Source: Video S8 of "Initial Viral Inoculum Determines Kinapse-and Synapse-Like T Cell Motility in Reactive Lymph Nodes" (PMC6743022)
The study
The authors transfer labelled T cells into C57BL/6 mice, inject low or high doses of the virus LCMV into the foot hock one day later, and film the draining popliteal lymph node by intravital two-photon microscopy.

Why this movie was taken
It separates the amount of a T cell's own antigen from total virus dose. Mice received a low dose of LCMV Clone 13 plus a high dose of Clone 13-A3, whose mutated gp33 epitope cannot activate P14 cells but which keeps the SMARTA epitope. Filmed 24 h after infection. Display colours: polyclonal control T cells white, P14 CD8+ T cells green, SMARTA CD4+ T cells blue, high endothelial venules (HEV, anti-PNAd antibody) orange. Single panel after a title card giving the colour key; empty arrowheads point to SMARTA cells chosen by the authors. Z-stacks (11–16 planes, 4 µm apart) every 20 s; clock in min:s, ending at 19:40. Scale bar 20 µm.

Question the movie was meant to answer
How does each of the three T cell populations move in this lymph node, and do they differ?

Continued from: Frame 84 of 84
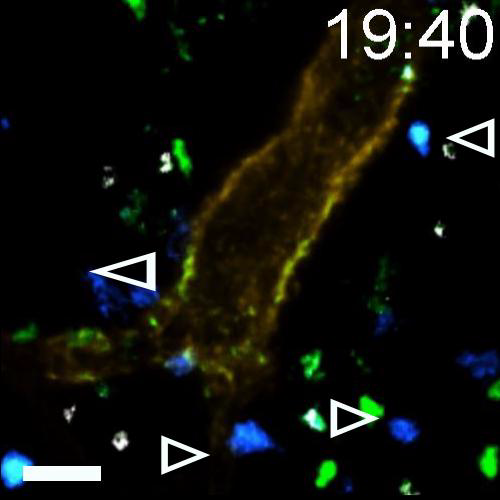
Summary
T cells search the paracortex by amoeboid crawling, and antigen recognition normally slows them through receptor signalling and adhesion. Around this venule, 24 h after infection, P14 cells alternated fast runs (often 15–20 µm/min) with pauses. They repeatedly slid past SMARTA cells and left, for example at about 01:20–03:40, 08:20–09:20 and 13:00–14:40. One P14 cell, or possibly two in turn, touched the right SMARTA cells from the start until at least 10:20, and another barely moved in the whole film.

Marked SMARTA cells usually moved only a few micrometres per minute while stretching, rounding and touching one another. They were slow rather than fixed: between 04:40 and 19:40 the upper and lower cells ended about 8–10 µm away, the right one about 23 µm, if followed correctly, and the left one 13 or 24 µm, depending on which of two touching cells it is. The venule and double-labelled objects stayed put, so this is slow migration rather than tissue drift. Control cells varied, from creeping to crawling 7–15 µm in a minute or less. No exit from the venule is shown: the P14 cell that emerged at 02:40 had entered the outline from the paracortex on the other side, and control cells crossed the wall outline in both directions.

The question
The movie answers this partly. SMARTA cells are slow and locally confined, though not fully arrested, while P14 cells keep a fast-running fraction (frames 28–44, 62–76 and 80–84). Over 20 s steps about 5% of SMARTA but 22% of P14 displacements exceeded 10 µm/min; typical steps were similar (about 3 and 4 µm/min) because P14 cells pause so often. Five P14/control images repeat the one before and were left out. The fast fraction is the clearest difference. In the paper's uninfected movie about half the steps of both populations exceeded 10 µm/min, so P14 cells are probably slowed here too; in its high-dose movie at 24 h almost no P14 steps did (1%, few cells). This fits own-antigen supply, rather than total virus dose, setting arrest, with scarce gp33, inflammation or tissue differences perhaps slowing P14 cells partly. Controls can migrate (frames 28, 32 and 49), but they are few and often slow (frame 70), so their rank is not clear. The example movies are single fields, the marked SMARTA cells were author-selected as synapse-like, and CD4 and CD8 cells may differ intrinsically. Tracking every cell in depth across several mice would be needed.

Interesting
1. SMARTA cells drift slowly while changing shape. They may crawl over presenting cells, move between them, or be carried by them. I am fairly confident of the drift but not of its cause. Labelled dendritic cells and a calcium reporter, with MHC II blockade, could separate these.

2. Several single SMARTA cells look larger than compact P14 cells, such as the lower marked one (about 12–14 µm long against 6–7 µm; frames 39 and 70). In the uninfected movie SMARTA cells were not the larger population. This could be early blast growth after activation. Confidence is low, because spreading, overlap and label brightness also affect apparent size. Three-dimensional volumes, plus flow cytometry for size, CD69 and CD25, would test it.

3. SMARTA cells part and touch again, below the venule branch early on and at the left site, where a dim SMARTA cell crawled in by 14:00 and then touched, nearly parted from and rejoined the marked one until 19:00. They may be revisiting one presenting cell or adhering to each other; chance is possible, while division is unlikely because the second cell was seen arriving. Confidence in the repeated contacts is moderate, and in their meaning low. Labelled dendritic cells and comparison with randomised tracks would help.

